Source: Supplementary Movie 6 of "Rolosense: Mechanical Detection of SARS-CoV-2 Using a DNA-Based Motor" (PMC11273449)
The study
The authors build motors from 5 µm silica beads coated with DNA. The beads sit on a gold chip coated with complementary RNA, and the enzyme RNaseH, which cuts RNA paired with DNA, powers rolling. Beads and chip also carry aptamers that bind the SARS-CoV-2 spike protein. The authors test how exposure to virus affects bead motion.

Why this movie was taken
It tests readout with a phone instead of a research microscope. Motors carrying aptamer 3 were incubated for 30 min at room temperature in artificial saliva spiked with UV-inactivated SARS-CoV-2 (B.1.617.2 in this experiment; the concentration in this movie is not stated), then put on the chip with RNaseH. A companion movie shows motors without virus. Single bright-field view, no fluorescence, through an iPhone 13 on a Cellscope (10× lens, LED light). The small round objects are the beads; other dark specks are not identified. One frame per 5 s; the clock runs 00:00 to 15:00 (min:s). The scale bar length is not given. There is no automatic focus-holding system.

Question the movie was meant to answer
Do the individual beads change position over 15 min after exposure to virus, and if so, how much?

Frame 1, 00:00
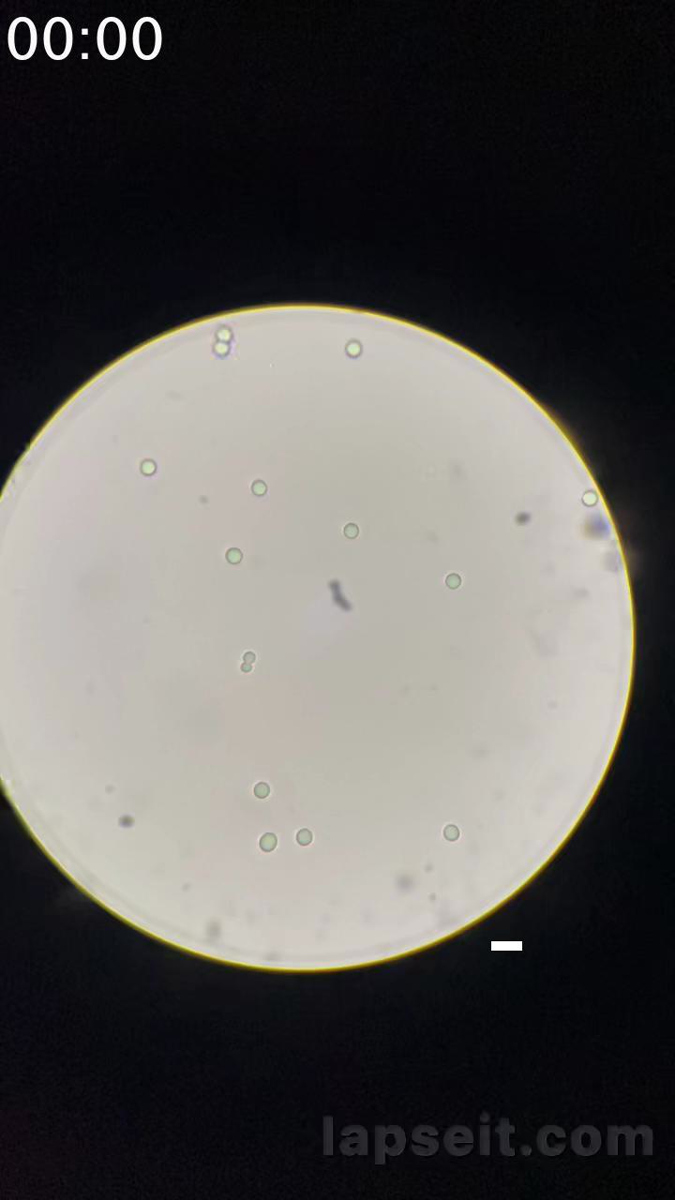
Each motor is a 5 µm silica bead whose DNA strands pair with complementary RNA on the gold chip, so many short duplexes hold it down at once. RNaseH cuts only RNA that is paired with DNA. As it destroys the duplexes beneath the bead, the freed DNA strands can bind only the uncut RNA beside the contact, and the bead rolls onto fresh RNA. In other work, such burnt-bridge motors avoid their own spent track and wander without a set direction.

The experiment adds a competing grip. Virions carry many spikes, so one caught by aptamers on a bead could also bind aptamers on the chip. RNaseH cannot cut that bridge, and enough bridges should stall the motor. Inactivated virus serves because only spike binding is needed, not infection.

At 00:00 about thirteen motor-sized beads lie scattered over the chip, most of them single, with one touching pair near the edge of the view that may be stuck together or simply neighbours. A second joined pair near the centre has smaller, unequal members, roughly 3 to 3.5 µm across if the others are 5 µm, so it may not consist of motors. Virions are far too small to see here, so bound virus is inferred from the incubation. One frame cannot tell a stalled motor from a rolling one; these positions are the reference for later displacement.

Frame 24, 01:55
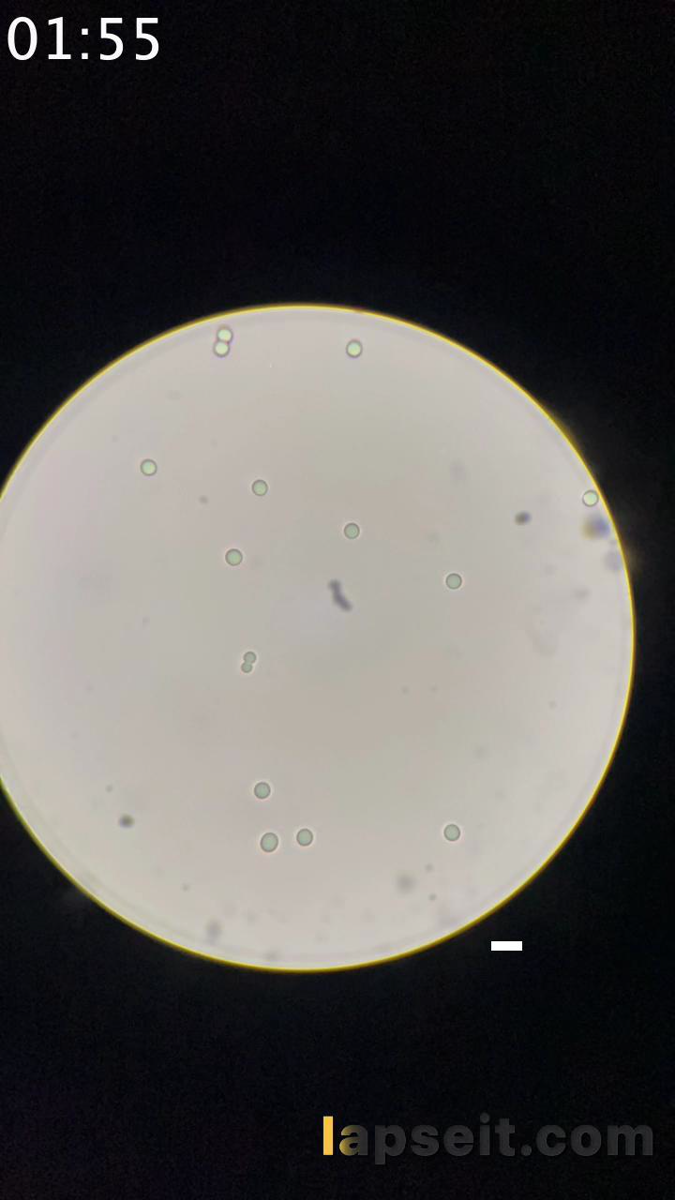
The motors stay bound in place through the first two minutes. Every bead is within about a tenth of its own diameter of where it began, and what little shift there is looks similar from bead to bead, as slight drift of the chip would give. Independent rolling should send beads in different directions. In other work, active motors of this kind roll at speeds above a micrometre per minute (PMC11273450), so a displacement should be starting to show. In the virus-free companion movie, about half of the tracked beads had already moved more than half a micrometre relative to the rest by this time.

The beads are also not loose: an untethered 5 µm bead would probably diffuse a few micrometres in this time. Something therefore holds each one. Uncut DNA–RNA duplexes, virus bridges, or both would do so, and weak RNaseH activity or nonspecific sticking would look the same. Two minutes may also be too early for slow starters.

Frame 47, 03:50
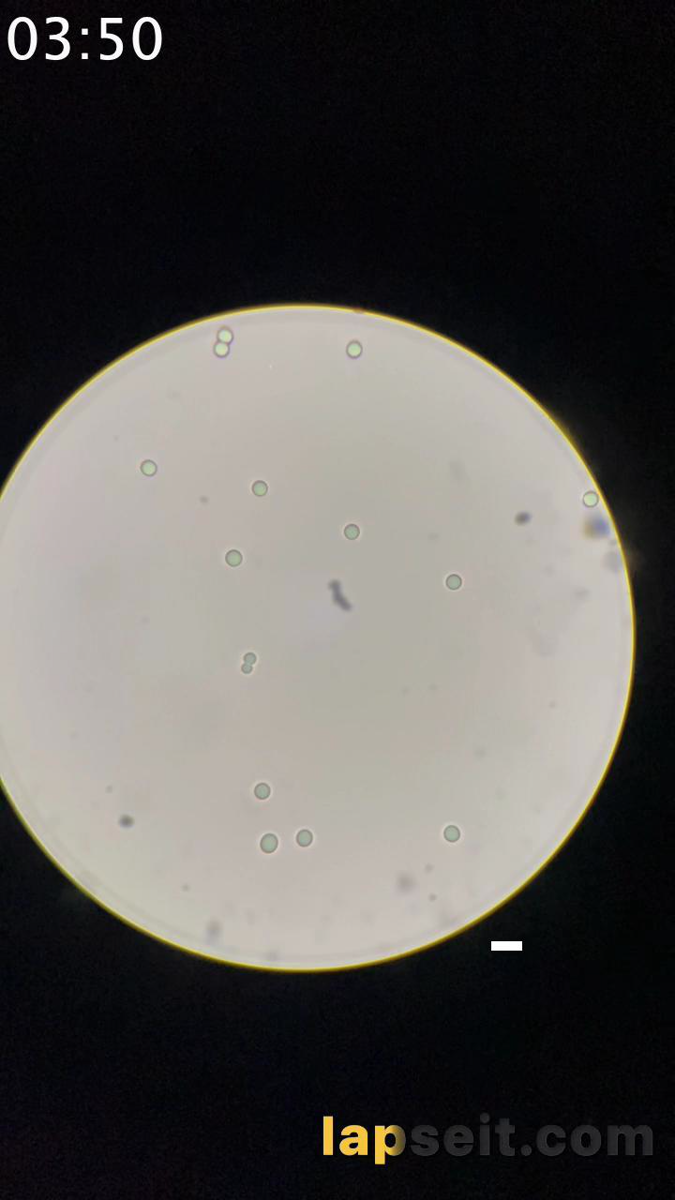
The motors are still held at the same spots almost four minutes in, and the slow-starter explanation is weakening. In the virus-free companion movie, about two thirds of the tracked beads had by this time moved more than half a micrometre relative to the rest, typically about 0.8 µm and in scattered directions. Here the beads share one tiny shift of under a tenth of a diameter. The dark specks do not share it and lie at the same places in the companion movie, so they sit in the optics, and the chip is drifting slightly with its beads.

The touching pair near the edge is a possible small exception. It tilts by about 4° near 02:20, as one member shifts by roughly 0.3 µm, and then holds the new angle. That is close to the measurement error; if real, it is rocking of a held pair rather than rolling.

No bead has come loose either, so some grip survives under each one. If RNaseH is active, it should be thinning the DNA–RNA duplexes beneath the beads, leaving spike–aptamer bridges to carry the load. That is inference: the companion is a separate chip, so inactive enzyme or nonspecific sticking on this one would look the same.

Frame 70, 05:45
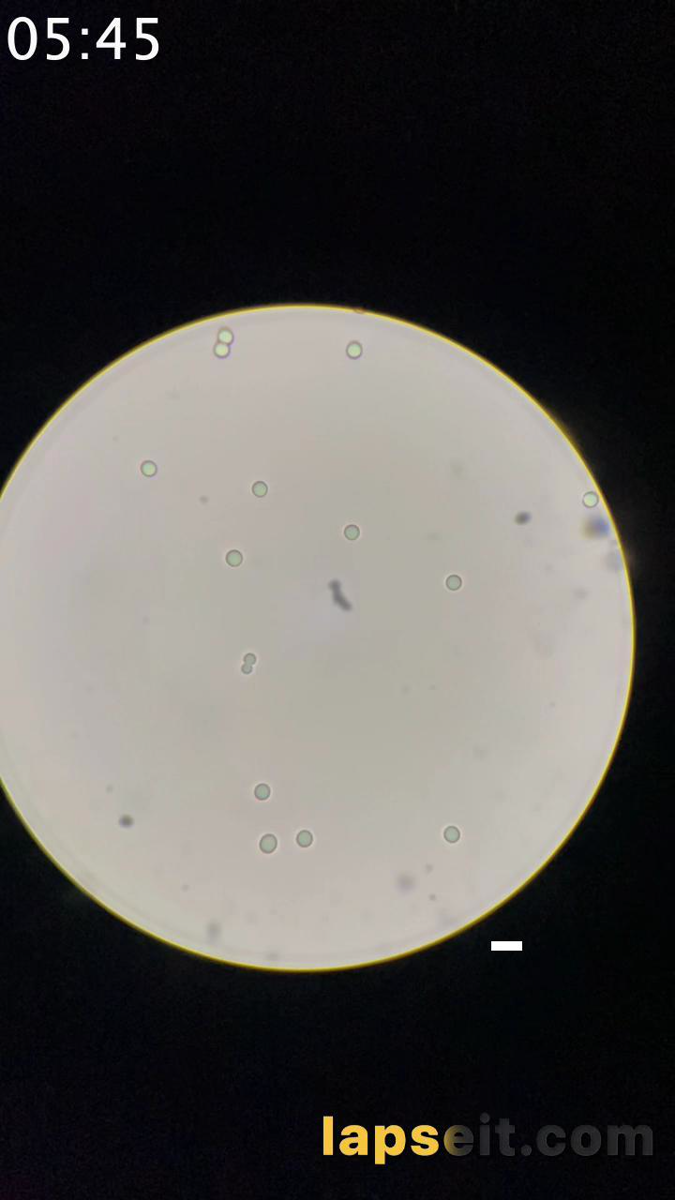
The motors made no visible progress between 03:50 and 05:45. Each bead stays within a small fraction of its diameter of its earlier place, with only the slight common shift already put down to chip drift, so no bead has broken free or begun to roll on its own.

The touching pair near the edge adds something about the grip. A pair held at a single point should swivel around it by Brownian motion, yet the line joining these two beads keeps its angle to within about a degree through this interval. Both members are therefore probably anchored, or one has several attachments spread across its contact. That fits many bonds acting together, whether virus bridges, uncut DNA–RNA duplexes or nonspecific sticking; it does not tell them apart. Nearly six minutes of stillness across separate beads makes a chance pause in each less likely and a shared cause, such as virus bridging or inactive enzyme, more likely.

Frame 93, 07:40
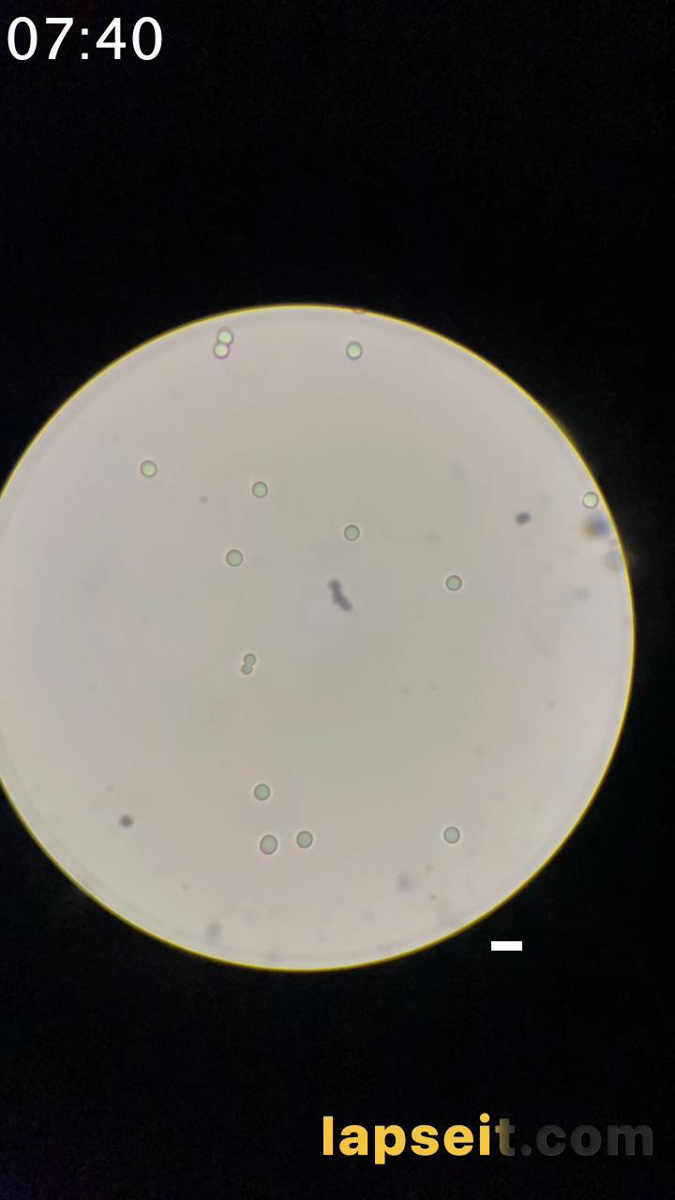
The motors remain stalled past the halfway point, with no bead rolling, detaching or arriving between 05:45 and 07:40. The cluster of three beads near the lower edge gives a check that chip drift cannot disturb: rolling by any one of them would change the spacing between them, and the triangle they form keeps its shape throughout. If the beads are 5 µm across, steps above roughly half a micrometre should show, so smaller rocking on flexible tethers could still go unseen.

The timing also says something about the grip. If RNaseH is working, the duplexes under each stationary bead should be running down with no fresh RNA rolled into reach, so a bead held only by duplexes would be expected to move or loosen. None does, which fits an enzyme-resistant hold such as spike–aptamer bridges. In other work, similar motors pinned by DNA duplexes that RNaseH cannot cut also stay in place, most moving less than a micrometre (PMC11823613). In the virus-free companion, every tracked bead had at some point moved more than half a micrometre by this time, which makes a general failure of the motors less likely, but inactive enzyme or nonspecific sticking on this chip remains possible.

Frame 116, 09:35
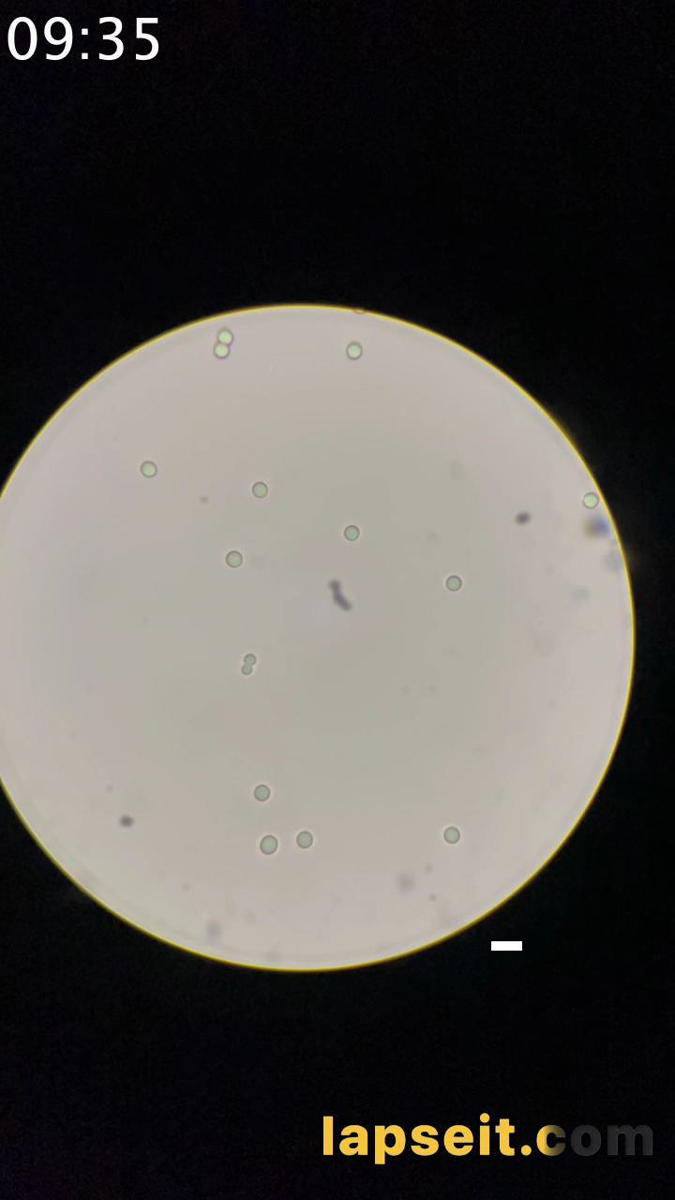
The motors are still stalled at 09:35: no bead rolled, pivoted or came loose after 07:40, and the pairs and the three-bead cluster keep their spacing and angles.

That every bead is held is informative in itself. Virions should be shared out among beads by chance, so at a low dose some beads would carry few or none and, with working enzyme, should roll. Finding no such escapee among roughly thirteen motor-sized beads suggests either enough virus to load nearly all of them or a cause common to the whole chip, such as inactive RNaseH or nonspecific sticking. The dose is not stated, so this cannot decide between them.

If virus is the brake, the length of the hold does not by itself demand many bonds. An unrelated RNA aptamer leaves the spike receptor-binding domain at about 2 × 10⁻⁴ per second when unloaded, a mean bond life of over an hour, and its multimers leave more slowly still (PMC8685691). The motor's pull should shorten such lifetimes, so several bonds sharing the load remain the likelier brake; aptamer 3 itself may differ. One cluster member looks slightly larger and oval throughout, so it may not be a standard single bead.

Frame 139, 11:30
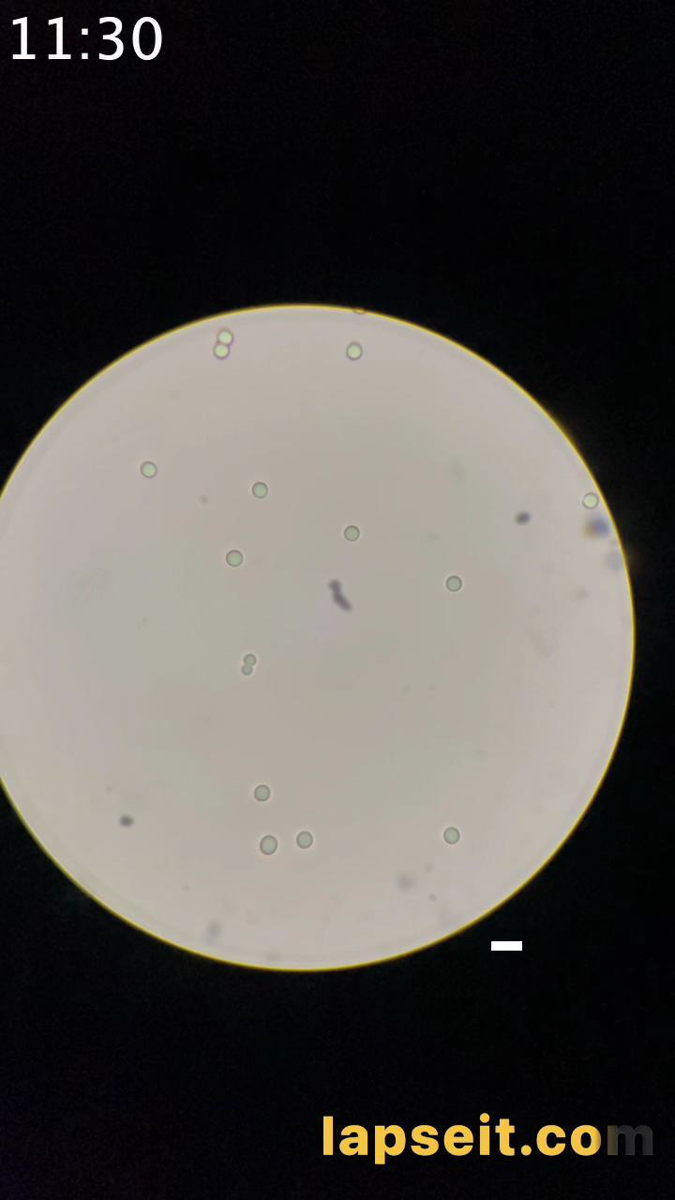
The motors did not visibly move between 09:35 and 11:30. Single beads, touching pairs and the three-bead cluster all keep their places, and none has come loose, so the hold is not measurably weakening. If RNaseH is active, virus bridges made of renewable bonds would give this steadiness, since they do not run down as cut RNA does.

Two limits on that reading are worth adding. RNaseH and beads met before the first frame, so any motor that rolled briefly and then stalled would look the same here. Saliva carried over with the beads could also slow the enzyme or make the beads stick. Beads in the virus-free companion do move, so if it went through the same saliva step, saliva alone is an unlikely brake; whether it did is not stated here.

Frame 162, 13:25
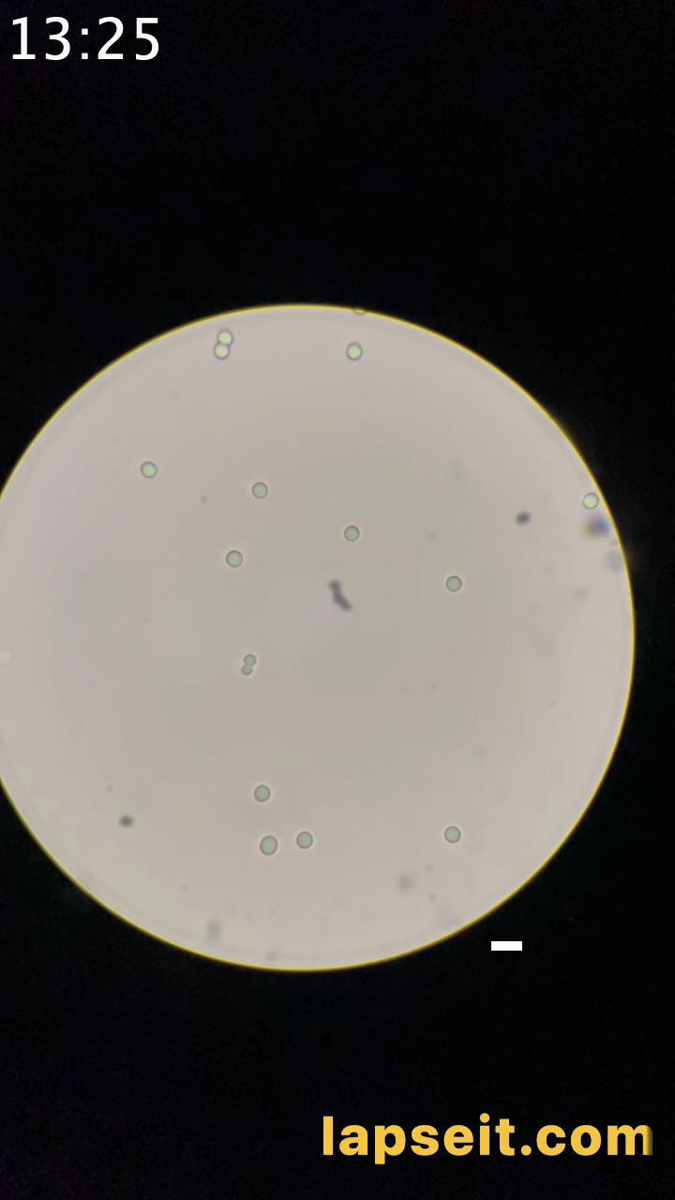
The motors remain stalled through 13:25. The single beads, touching pairs and three-bead cluster hold their places and spacing. One lone bead near the lower right edge may have shifted by under a tenth of its diameter, but that is within the measurement uncertainty and is not evidence of rolling.

The length of the stall now limits how active these motors can be. If the beads are 5 µm across, none has ended up more than about 0.3 µm from its starting place, once the common drift is removed, after more than thirteen minutes. In the virus-free companion, the typical bead had moved about 2 µm by this time, and over nine in ten had moved more than half a micrometre. Partial slowing, such as a sluggish enzyme might cause, therefore fits less well than a near-complete block. Dense spike–aptamer bridging could provide one, but so could fully inactive RNaseH or firm nonspecific sticking, and stillness alone cannot choose among them.

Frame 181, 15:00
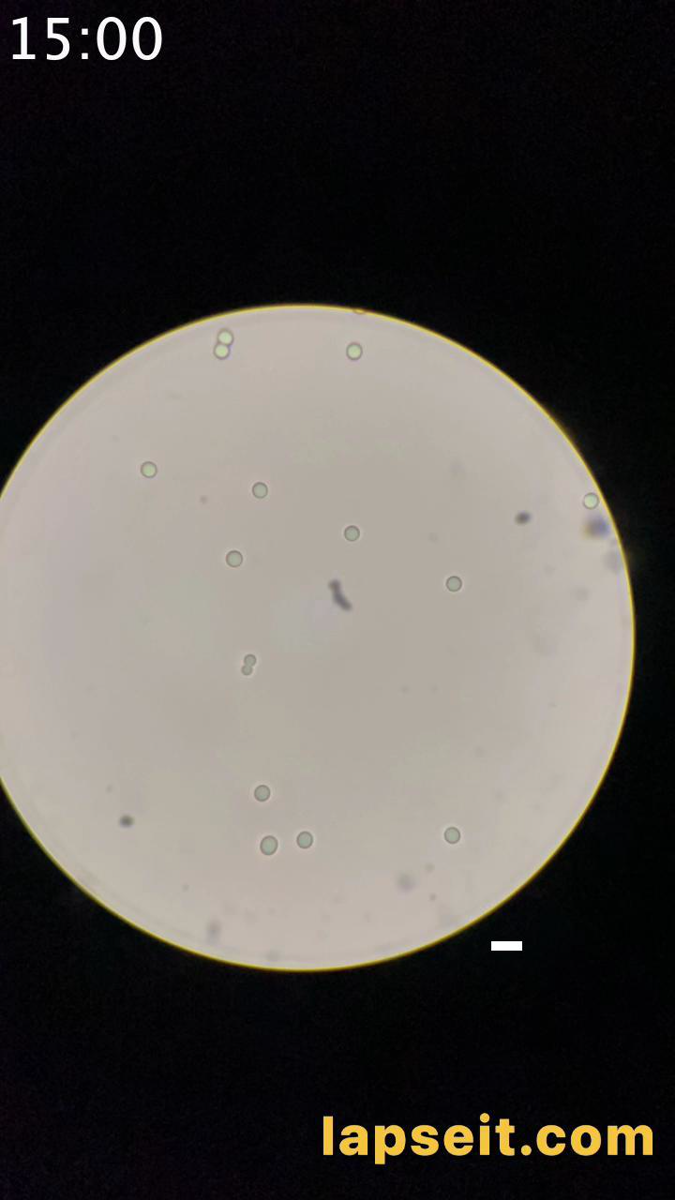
The motors finish the 15 minutes still stalled: between 13:25 and 15:00 no bead rolls, pivots or comes loose. The lone bead whose possible slight shift was noted at 13:25 is back within a fraction of that shift by the end, which supports measurement error. So the movie's answer is no resolvable displacement of any bead relative to its neighbours, meaning less than about 0.3 µm if the beads are 5 µm.

If the enzyme is working, the hold must also outmatch the motor's own pull. In other work, similar motors generate forces of roughly 100 pN (PMC11273450), probably more than one aptamer–spike bond withstands, so several bonds sharing the load is the likely brake. This is what would make a phone sufficient: virions too small to see would be reported by micrometre-sized beads failing to travel. The virus-free companion supports that reading, because through the same phone its beads wander independently, typically by about 2 µm and in one case by about 10 µm. It is a separate chip, so inactive RNaseH or nonspecific sticking on this one is made less likely but not excluded.

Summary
Each motor is a DNA-coated silica bead paired to RNA on the chip. RNaseH cuts the paired RNA, so an active bead should roll onto fresh RNA. Virions whose spikes bind aptamers on both bead and chip would add bridges the enzyme cannot cut.

About thirteen motor-sized beads were in view at 00:00, along with a pair of smaller bodies. None had rolled away by 03:50, when most beads in the virus-free companion movie had already moved measurably, or by 07:40, 11:30 or 15:00. None detached or arrived. The beads drifted together by about a sixth of a diameter over the movie, mostly before 07:40, while the dark specks stayed put. The specks lie at the same places in the companion, so they sit in the optics, and the common shift is probably chip drift.

Some hold therefore persisted under every bead. Many spike–aptamer bonds sharing the load could provide it if RNaseH was active, but virions, bonds and enzyme activity are not visible here.

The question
The individual beads do not measurably change position over 15 minutes. Comparing 00:00 with 15:00, all shift slightly in the same direction. Once that is discounted, no bead ends more than about 0.3 µm from its starting place, taking the beads as 5 µm. No bead makes an excursion of more than about half a micrometre and returns, and the three-bead cluster keeps its shape.

The virus-free companion, measured the same way, gives the contrast. Of 43 beads that could be followed, 40 ended more than half a micrometre from where they started relative to the rest. The typical displacement was about 2 µm and the largest about 10 µm. In other work, similar motors average about 6 µm net in 30 minutes (PMC11823613).

The movie answers clearly whether and how much the beads moved. With the companion, virus is the likeliest reason they did not. The two are separate chips, and whether both went through the same saliva step is not stated here, so inactive RNaseH, saliva effects or nonspecific sticking in this one preparation are not excluded.

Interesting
First, no bead escaped. With none of thirteen rolling, the mobile fraction is probably below about 20%, whereas nearly all companion beads moved. Virus may have loaded nearly every bead, or this whole chip may have been inactive. I am confident of the uniformity, less so of its cause. A dose series with saliva-treated, virus-free beads would test it: moving and stalled beads should mix at low dose.

Second, the touching pair near the edge tilted by about 4° near 02:20, as one member shifted by roughly 0.3 µm, then held its angle to within about a degree to the end. Beads might rock briefly before further bonds lock them. Confidence is low, since the change is near measurement error and image compression is visible around this pair. In the companion, touching beads swing round each other by tens of degrees. Faster, higher-magnification imaging from the moment RNaseH is added would test it.

Third, the central pair has smaller, unequal members, and one cluster member is oval. They could be irregular silica or contaminants such as yeast. The companion also contains a joined, two-lobed body, and that one turns over time while the pair here does not. The shapes are fairly clear, the identities guesses. Fluorescent bead DNA and a cell stain would distinguish them.

